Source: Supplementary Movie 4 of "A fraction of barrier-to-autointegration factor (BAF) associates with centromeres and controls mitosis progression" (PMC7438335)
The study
The authors work in cultured Drosophila S2 cells. They use RNAi and tagged proteins to ask what the protein BAF does at centromeres and in mitosis, together with the centromere protein CENP-C and the phosphatase PP4.

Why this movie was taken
It is one of several live recordings of cells whose own CENP-C was depleted with dsRNA and which express an RNAi-resistant GFP::CENP-C lacking the short FIM motif that binds PP4. Green is this GFP-tagged CENP-C; red is Nup-107::mRFP, a nuclear pore protein used to label the nuclear envelope. Left panel: transmitted light, projection of three z-planes. Right panel: merged red and green fluorescence, maximum projection of all z-planes. Spinning-disc microscopy, one stack every 2 min; the printed clock appears to be hours:minutes, 00:00 to 01:46. No scale bar is visible in the frames supplied. Other cells are also in view.

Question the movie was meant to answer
How does a cell with this altered CENP-C go through division, what does the nuclear envelope marker do over time, and what do the resulting cell or cells look like?

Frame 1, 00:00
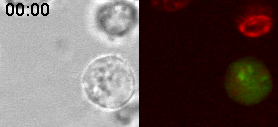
The system is a Drosophila S2 cell whose centromeres carry GFP::CENP-C. CENP-C normally links the centromeric CID (CENP-A) nucleosomes to the outer kinetochore, which captures spindle microtubules. In flies its FIM motif also docks PP4 through the subunit Falafel; this version lacks that motif. In other work, part of such FIM-less CENP-C leaves the centromeres in mitosis and collects along the spindle and its poles, while CID stays put (PMC4354016). PP4 also maintains a dephosphorylated pool of BAF at centromeres (PMC9968693), whereas NHK-1/VRK1 phosphorylation loosens BAF from DNA (PMC11835388). The experiment asks whether losing PP4 docking disturbs segregation or the nuclear envelope, which Nup-107 reports.

The GFP-expressing cell is probably already in mitosis, before anaphase. It is round, and Nup-107 forms no rim but a haze across the cell, whereas its GFP-negative neighbour has the closed ring of an interphase nucleus. CENP-C also fills the cell, but that says little about the nuclear barrier, because cytoplasmic CENP-C is equally diffuse before envelope breakdown in the control movie. Brighter CENP-C foci, probably centromeres but possibly including displaced protein, cluster toward one side with a weaker one near the opposite edge. They form no clear plate, though projection could hide one. Weak Nup-107 expression could also explain the missing rim.

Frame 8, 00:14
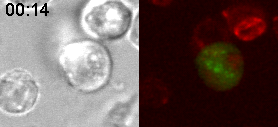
The cell is still in mitosis before anaphase, with its CENP-C foci apparently being moved by the spindle. They clustered toward one side at the start, lie more centrally by about 00:04, then keep rearranging, and by 00:14 form a loose, oblique band with a few outliers. This would fit kinetochores attaching and starting to congress, although drift and cell rotation could contribute and some foci may be CENP-C that has left the centromeres. They are more dispersed than in the control cell, whose CENP-C is already one tight cluster 10–14 minutes after envelope breakdown. The foci have not split into two sets and no furrow has formed; 14 minutes is not long, since the control took about 22 from breakdown to anaphase.

Nup-107 still forms no rim, but from about 00:06 a stronger patch lies beside the centromere band, over a granular region of cytoplasm. In other work S2 mitosis is semi-closed, and discontinuous membranes with mitochondria surround the spindle after the envelope disassembles (PMC6003134). The patch could be such membrane, or envelope that has not fully disassembled. It does not look like a re-forming nucleus, since it lies off the centromeres.

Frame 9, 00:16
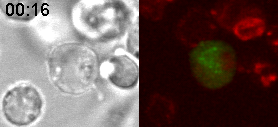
The cell is still in mitosis before anaphase, and its centromeres keep rearranging without separating. The FIM-less CENP-C foci now look finer and form a bent, open array instead of the thicker oblique band at 00:14. Sister kinetochores may be shifting on the spindle, but the cell and its neighbours also moved between stacks, so rotation or a focus change could produce the same look. No two sets have moved apart, and the cell stays round with no furrow.

The Nup-107 haze remains beside the centromeres, and it coincides with a cluster of granules and vesicles now clearer in transmitted light. Since spindles usually exclude such organelles, this favours membrane crowded beside the spindle over nucleoporin on a spindle half, though it does not prove it. No rim surrounds the centromeres, so nuclear reassembly has not visibly begun. The strong Nup-107 clumps nearby belong to another cell that has drifted into view.

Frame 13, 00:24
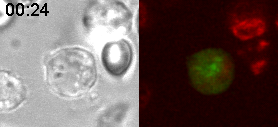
The cell remains in mitosis before anaphase, its centromeres still gathered near the middle and still shifting. The FIM-less CENP-C foci draw into a fairly narrow band by 00:18, blur into a central patch around 00:22, then look brighter and more clumped at 00:24, with fainter signal reaching to one side. This back-and-forth fits kinetochores oscillating or a spindle turning, though focus contributes. The foci have not parted into two sets and the cortex has not furrowed, so anaphase has not visibly begun. The cell has now been in mitosis for at least 24 minutes, about as long as the control cell needed from envelope breakdown to anaphase, so it is only beginning to look slow.

Granules and vesicles now flank a smoother central zone, clearest at 00:20–00:22. That zone is probably the spindle and chromosome region, from which organelles are excluded. The Nup-107 patch stays over the granules on one side at about twice the level of the rest of the cell, whereas the control cell's Nup-107 evened out within about 12 minutes of breakdown. Persistent envelope or spindle-associated membrane would fit; no Nup-107 rim encloses the centromeres.

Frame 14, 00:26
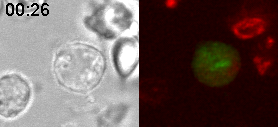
The cell is still in mitosis without visible anaphase, and its spindle appears to be pulling many centromeres into one tight group. The FIM-less CENP-C foci, clumped centrally at 00:24, are now mostly drawn into a compact, slightly oblique bar displaced toward the side with the Nup-107 patch. Fainter, more diffuse signal lies across the middle on the opposite side. A metaphase alignment seen edge-on after the cell shifted and perhaps turned is the simplest reading, with the fainter signal as unaligned centromeres, soluble protein or CENP-C on the spindle. Sisters parting would instead give two sets of similar brightness moving away from each other, and there is only one compact group. Such tight grouping suggests that kinetochores carrying this CENP-C can be gathered by spindle microtubules.

The smooth organelle-free zone now looks broader, with granules pushed to opposite flanks, as expected around a spindle. The cortex remains round without a furrow, and Nup-107 is still a one-sided peripheral crescent with no rim around the centromeres, so nuclear reassembly has not visibly started.

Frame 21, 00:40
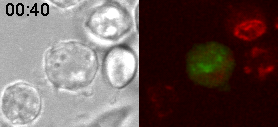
The cell is still in mitosis without visible anaphase, and its centromeres are being rearranged rather than delivered to two poles. The compact bar of FIM-less CENP-C foci breaks into clumps by 00:28 and scatters across the middle by 00:32. It then draws into an oblique array at 00:36–00:38, and by 00:40 most signal sits in a bright elongated cluster on one side, with fainter foci trailing toward the opposite side.

The spindle is probably turning while alignment stays incomplete or unstable, which could keep the checkpoint active. The uneven pattern at 00:40 is too irregular to call separation, and the foci as a whole have not spread further apart. At least 40 minutes before anaphase is already nearly twice the 22 minutes of the control cell, so this mitosis is slow; one cell cannot show that lost PP4 docking is the reason.

Granules still surround the smooth central zone and no furrow forms. Nup-107 remains a one-sided crescent over the granules, about twice the level elsewhere in the cell, so nuclear pore material is still concentrated there long after it had dispersed in the control. It does not enclose the centromeres, so the nucleus is not visibly reassembling.

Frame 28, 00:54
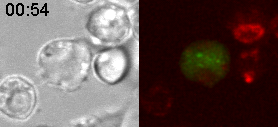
The cell remains in mitosis, its CENP-C still being rearranged without delivery to two poles. At 00:42 the FIM-less CENP-C foci lie in two roughly parallel rows, by 00:44 the rows form a narrow, elongated loop, and by 00:48–00:50 they have merged into a central cluster. Anaphase is thereby excluded, since separated sisters would not rejoin. A tilted plate seen partly face-on would explain it. So would CENP-C strung along a spindle, because FIM-less CENP-C partly shifts onto the spindle in other work (PMC4354016), and no label here marks centromeres independently. By 00:54 the cluster has loosened into separate spots, one brighter than the rest, suggesting that alignment is not being held, although rotation and focus may contribute.

At least 54 minutes before anaphase strengthens the case for a prolonged mitosis, probably with the checkpoint unsatisfied; the cause remains untested here.

The cortex becomes more ragged and bleb-like on the side that held the Nup-107 patch, but no furrow cuts in. The patch is clear over a CENP-C-poor region until 00:44 and then fades into a more even haze, so the pore-containing material seems finally to disperse; no rim encloses the centromeres.

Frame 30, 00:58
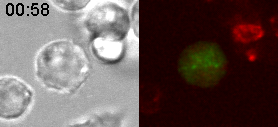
The cell is still in mitosis before visible anaphase, and its centromeres continue to regroup. The loose FIM-less CENP-C spots of 00:54 form a short double array at 00:56. By 00:58 several foci lie in a thin row across the cell, with a broader, blurred patch on the side away from the former Nup-107 haze. The row probably represents kinetochores aligned near the spindle equator, and the patch others out of focus or not aligned. Sister separation is possible, but earlier double rows merged again and no second discrete set is visible here. Rotation could also contribute.

The cortex has become rounder and less ragged, so the irregular edge at 00:54 was not the start of a furrow. The Nup-107 haze is now fainter and less concentrated on one side, with no rim, which fits dispersed membrane rather than nuclear reassembly. Pre-anaphase mitosis has now lasted at least 58 minutes.

The refractile neighbour has moved against the cell above it; they were separate at 00:54, so their paired outline is contact, not division.

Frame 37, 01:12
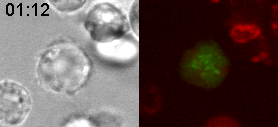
The cell is still in mitosis without visible anaphase, and it gathers its centromeres into a line but does not keep them there. The FIM-less CENP-C foci form a loose, arched band at 01:00–01:04. By 01:08–01:10 many lie in a thin line across the cell, broken near its middle, with diffuse CENP-C signal mostly on one side. This is probably a plate seen nearly edge-on, so kinetochores with this CENP-C can apparently still be aligned by microtubules. By 01:12 the line has given way to short streaks scattered centrally. A turning spindle could do this within two minutes, as could lost alignment; sisters parting is possible, but no two polar sets exist.

With at least 72 minutes before visible anaphase, the checkpoint probably remains active, though this cell alone cannot tie the delay to lost PP4 docking. The cortex is slightly uneven but not furrowed. CENP-C still fills the cell and Nup-107 remains a faint peripheral haze without a rim, so no nuclear compartment has visibly re-formed.

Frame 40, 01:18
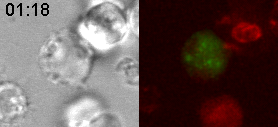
The centromeres are losing their alignment and spreading across the cell, without moving apart as two sets. The short streaks of FIM-less CENP-C seen at 01:12 resolve into separate spots scattered through the middle by 01:14–01:16. At 01:18 the foci lie in a few clumps: one close to the cell margin, another toward the opposite side, and more signal between and above them. Sisters moving to two poles should form two matched sets and lengthen the cell. This uneven, roughly three-way grouping is spread no wider than the foci were earlier in this mitosis, and the cell has not elongated. Unaligned chromosomes, a multipolar spindle, a tilted plate, or CENP-C displaced toward several spindle poles would each fit.

No furrow is visible, and the smooth central zone remains flanked by granules. Nup-107 is still a weak haze without a rim around any clump; the stronger signal touching the cell edge probably belongs to a neighbour. The refractile neighbour now presses against or overlaps this cell, so its altered outline there is probably contact rather than cytokinesis.

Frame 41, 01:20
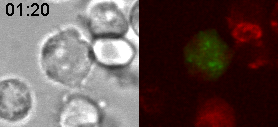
The cell is still in mitosis, and its centromeres stay dispersed instead of moving apart. The FIM-less CENP-C foci keep roughly the same three-way grouping: the patch near one margin is fainter, while the two brighter clumps have not clearly gained distance from each other or from it. Separating sisters should have moved measurably in two minutes, so unaligned chromosomes, a multipolar spindle or a tilted plate fit better than anaphase.

The cortex stays broadly round. Its shallow notch lies near the refractile neighbour and has no partner on the opposite side, so it is probably contact or a bleb. Nup-107 forms no rim around any clump, so no nucleus is visibly re-forming. The stronger Nup-107 signal that touched the cell edge is no longer there, which supports its belonging to a neighbour.

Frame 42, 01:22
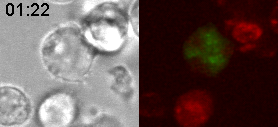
The cell is still in mitosis without visible anaphase, and its FIM-less CENP-C now lies in a three-armed pattern, with arms toward one margin and two other sides that meet near the middle. The foci are blurrier than at 01:20, but the three-way grouping has persisted since 01:18 and the arms have not clearly moved apart. The diffuse CENP-C follows the arms too, leaving part of the cell CENP-C-poor. A branched arrangement would fit a spindle with three poles, with CENP-C partly displaced along its microtubules, as described for this mutant in other work (PMC4354016). No spindle is labelled, however, and scattered, unaligned chromosomes projected together remain just as possible.

The cortex is round and fairly smooth, and no furrow has followed the spread of centromeres. The refractile neighbour has slid over the cell above it, so its changing outline is movement and contact, not division of the CENP-C cell. Nup-107 remains a weak haze, mostly in the CENP-C-poor periphery, without a rim around any arm, so nuclear reassembly is still not visible after at least 82 minutes.

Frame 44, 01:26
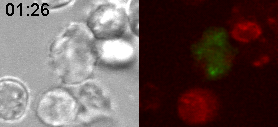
The cell has probably entered anaphase, with centromeres now moving outward and the cortex beginning to change shape. At 01:24 the FIM-less CENP-C keeps its three-armed pattern. By 01:26 two arms have drawn apart toward opposite ends of the cell, the spread along that axis growing by about a third in two minutes after staying nearly constant. One arm ends in a compact bright cluster near the margin, and few bright foci remain between them. The third, weaker group still lies to one side, so segregation may be running toward three poles, or some chromosomes may be left behind; without a spindle marker I cannot tell.

The cortex turns ragged at 01:24, and the round cell becomes a narrower oval along the axis of main separation by 01:26. This fits anaphase elongation with cortical blebbing, although crowding neighbours could contribute. No furrow clearly cuts in. If the separation holds, mitosis had already lasted over 80 minutes before anaphase, against about 22 in the control cell. Nup-107 still forms no rim around any centromere group, as expected this early.

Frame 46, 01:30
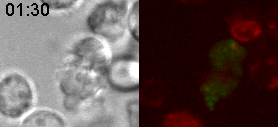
The cell is now dividing: its centromeres have gone to opposite ends and the cortex is constricting between them, which confirms the anaphase suggested at 01:26. By 01:28 the cell has lengthened, with FIM-less CENP-C concentrated in two end regions, and by 01:30 it is two lobes joined by a waist, probably a cytokinetic furrow driven by an actomyosin ring. Pre-anaphase mitosis therefore lasted over 80 minutes, yet the cell did eventually exit.

The third centromere group is no longer distinct, which weakens the tripolar reading, though lagging chromosomes could be hidden. The two sets look unequal: several foci extend into a bleb-like protrusion at one pole, while the other lobe shows mostly diffuse CENP-C. Focus may exaggerate this. Blebbing at the poles and waist probably reflects cortical contractility.

Nup-107 haze lies mainly between the sets, perhaps as membrane in the midzone, and no rim encloses either. The small Nup-107-positive spot at the far lobe touches a neighbour, so it is not evidence of nuclear reassembly.

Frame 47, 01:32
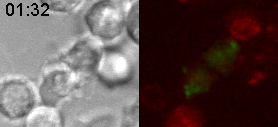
The cell is completing furrow ingression, and its two centromere sets now sit at the far ends of two nearly separate daughters. The FIM-less CENP-C signal drops almost to background between the lobes, so the furrow has deepened quickly since 01:30. A thin bridge probably remains, as abscission takes much longer in other work. The upper daughter now has a distinct polar cluster, so the inequality I described at 01:30 was at least partly focus.

A small CENP-C focus lies apart from the main cluster, at the lower daughter's margin toward the furrow. It could be a centromere left behind, perhaps from the earlier third group, or CENP-C in a bleb. The pole protrusion has been drawn in, while the cortex beside the furrow still looks ragged, suggesting contractility remains high.

Nup-107 is a weak haze, mainly toward the daughters' inner sides, with no rim around either centromere set. Nuclear reassembly is not yet visible; this is still only minutes after segregation.

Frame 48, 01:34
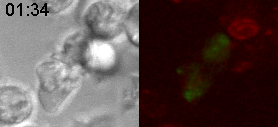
The two daughters are now in late cytokinesis, and their centromere sets remain apart at opposite ends. The lower daughter has stretched into a wedge, with its main FIM-less CENP-C cluster in a smooth polar region and granules crowded toward the furrow. This probably reflects chromosomes held near the pole while organelles are excluded from them. In the upper daughter, CENP-C is more evenly spread with only a blurred polar concentration, probably because the cluster has turned or left focus.

The isolated CENP-C focus persists at the lower daughter's furrow-side margin, inside its outline. That makes noise unlikely and favours a misplaced centromere, hence perhaps a mis-segregated chromosome, although an aggregate or CENP-C in a cortical protrusion remains possible.

Nup-107 still forms no rim around either set or the isolated focus, and only a weak haze lies toward the lower daughter's furrow side. About eight minutes after apparent anaphase onset, that alone does not show defective reassembly. The refractile neighbour has moved against the upper daughter and partly hides it.

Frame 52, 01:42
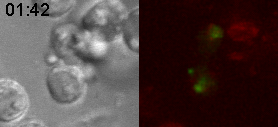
The daughters are leaving mitosis and have begun rebuilding nuclei, first in the upper one. There, FIM-less CENP-C draws into a compact polar patch by 01:38 while Nup-107 rises to more than twice the level of the surrounding cytoplasm around it and stays so through 01:42. This fits nuclear pore proteins returning to chromatin about 12 minutes after apparent anaphase onset, slightly later than the 8–10 minutes in both daughters of the control cell. The rim is incomplete, but its signal makes weak Nup-107 expression a poor explanation for its earlier absence.

The lower daughter lags: Nup-107 is still indistinct there at 01:38, then gathers over its contracting CENP-C by 01:42, at about twice the cytoplasmic level. Its isolated CENP-C focus stays apart as the main mass compacts, so a stray chromosome could be left outside the nucleus and form a micronucleus; no Nup-107 is resolved around it.

Diffuse CENP-C fades in both daughters, but signal also drops in an undividing neighbour, so loss of signal rather than import or destruction may explain much of it. In the control, diffuse CENP-C stays in the cytoplasm after nuclei re-form.

The lower daughter rounds up and the upper spreads, with blebs left between them; abscission cannot be judged.

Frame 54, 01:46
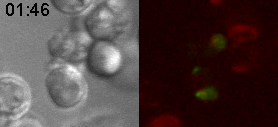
Both daughters are now rebuilding nuclei, the lower one catching up with the upper. In the lower daughter, FIM-less CENP-C contracts by 01:46 into a compact wedge with its brightest focus at one tip, and Nup-107 over it now equals the upper daughter's level. This probably reflects pore proteins returning to chromatin, well established about 18–20 minutes after apparent anaphase onset, against 8–10 in the control cell. The upper nucleus is rounder, with Nup-107 along one side; neither has a resolved, continuous rim, and overall fading of the signal makes gaps hard to judge.

The isolated CENP-C focus remains near the old furrow, farther from the main mass than at 01:42. It has been left out of the main nucleus, perhaps as a mis-segregated chromosome that could form a micronucleus. Displaced or aggregated CENP-C is also possible, since this mutant protein partly leaves centromeres in mitosis (PMC4354016), and no clear Nup-107 surrounds it.

The daughters still touch, so abscission is unresolved and they could yet share cytoplasm as one cell with more than one nucleus. The cell shows a prolonged mitosis, possible mis-segregation and slow, asynchronous envelope assembly; linking these to lost PP4 docking needs many cells with controls.

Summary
CENP-C links centromeric chromatin to the kinetochore and, in flies, docks PP4 through its FIM motif; BAF connects chromatin to the nuclear envelope. This S2 cell expresses FIM-less CENP-C and was apparently already in mitosis at 00:00, with no Nup-107 rim. Its CENP-C foci repeatedly gathered into bars or lines (00:26, 00:58, 01:08–01:10) and dispersed, probably through unstable alignment, though spindle rotation, focus and CENP-C that has left the centromeres (PMC4354016) may contribute. A one-sided Nup-107 patch beside them lasted until about 00:44. The foci lay in three groups from 01:18. Two sets moved apart between 01:24 and 01:26, and a furrow cut between them at 01:30–01:32, so pre-anaphase mitosis lasted over 80 minutes, against about 22 in the control movie. Nup-107 gathered around the upper daughter's compact CENP-C by 01:38 and the lower daughter's by 01:42–01:46. A separate CENP-C focus, visible from 01:32, stayed outside the main nuclei.

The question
The movie answers this partly. The cell divides, but only after a long delay. Nup-107 never forms a rim during mitosis, yet stays concentrated over granular cytoplasm for at least 44 minutes, whereas in the control it evens out within about 12 minutes of envelope breakdown; this fits slow disassembly or persistent envelope material, or membrane around the spindle. It returns in patches about 12 minutes after anaphase onset in the upper daughter and 16–20 in the lower, against 8–10 in the control. The result is two touching lobes, each with a compact CENP-C-positive nucleus, plus one isolated focus. The published description of this movie calls the outcome a multinucleated cell. That would follow if the lobes still share cytoplasm or the focus is a micronucleus, but neither is resolved before the movie ends. One cell without a spindle or DNA label cannot show that lost PP4 docking caused these effects.

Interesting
1. The isolated CENP-C focus may be a chromosome forming a micronucleus. I am fairly confident that it lies outside the main nuclei, less so that it contains DNA, because displaced or aggregated CENP-C would look the same. Label histone and CID, add a lamin or nuclear-import reporter, and follow it longer.

2. Diffuse CENP-C shrinks to compact nuclei while Nup-107 is still patchy, whereas control daughters keep cytoplasmic CENP-C. Import, chromatin binding or degradation could do this, but an undividing neighbour fades over the same minutes, so signal loss explains part of it. Compare an NLS reporter, BAF and total CENP-C in both daughters, with a constant reference signal.

3. Three CENP-C groups persist from 01:18 to about 01:24, yet division is two-way. Transient multipolarity with pole clustering could explain this and the stray focus, as could CENP-C drawn toward spindle poles; I hold either with low confidence. Image tubulin, a centrosome marker and CID, with Mad2 or BubR1 to test checkpoint activity.

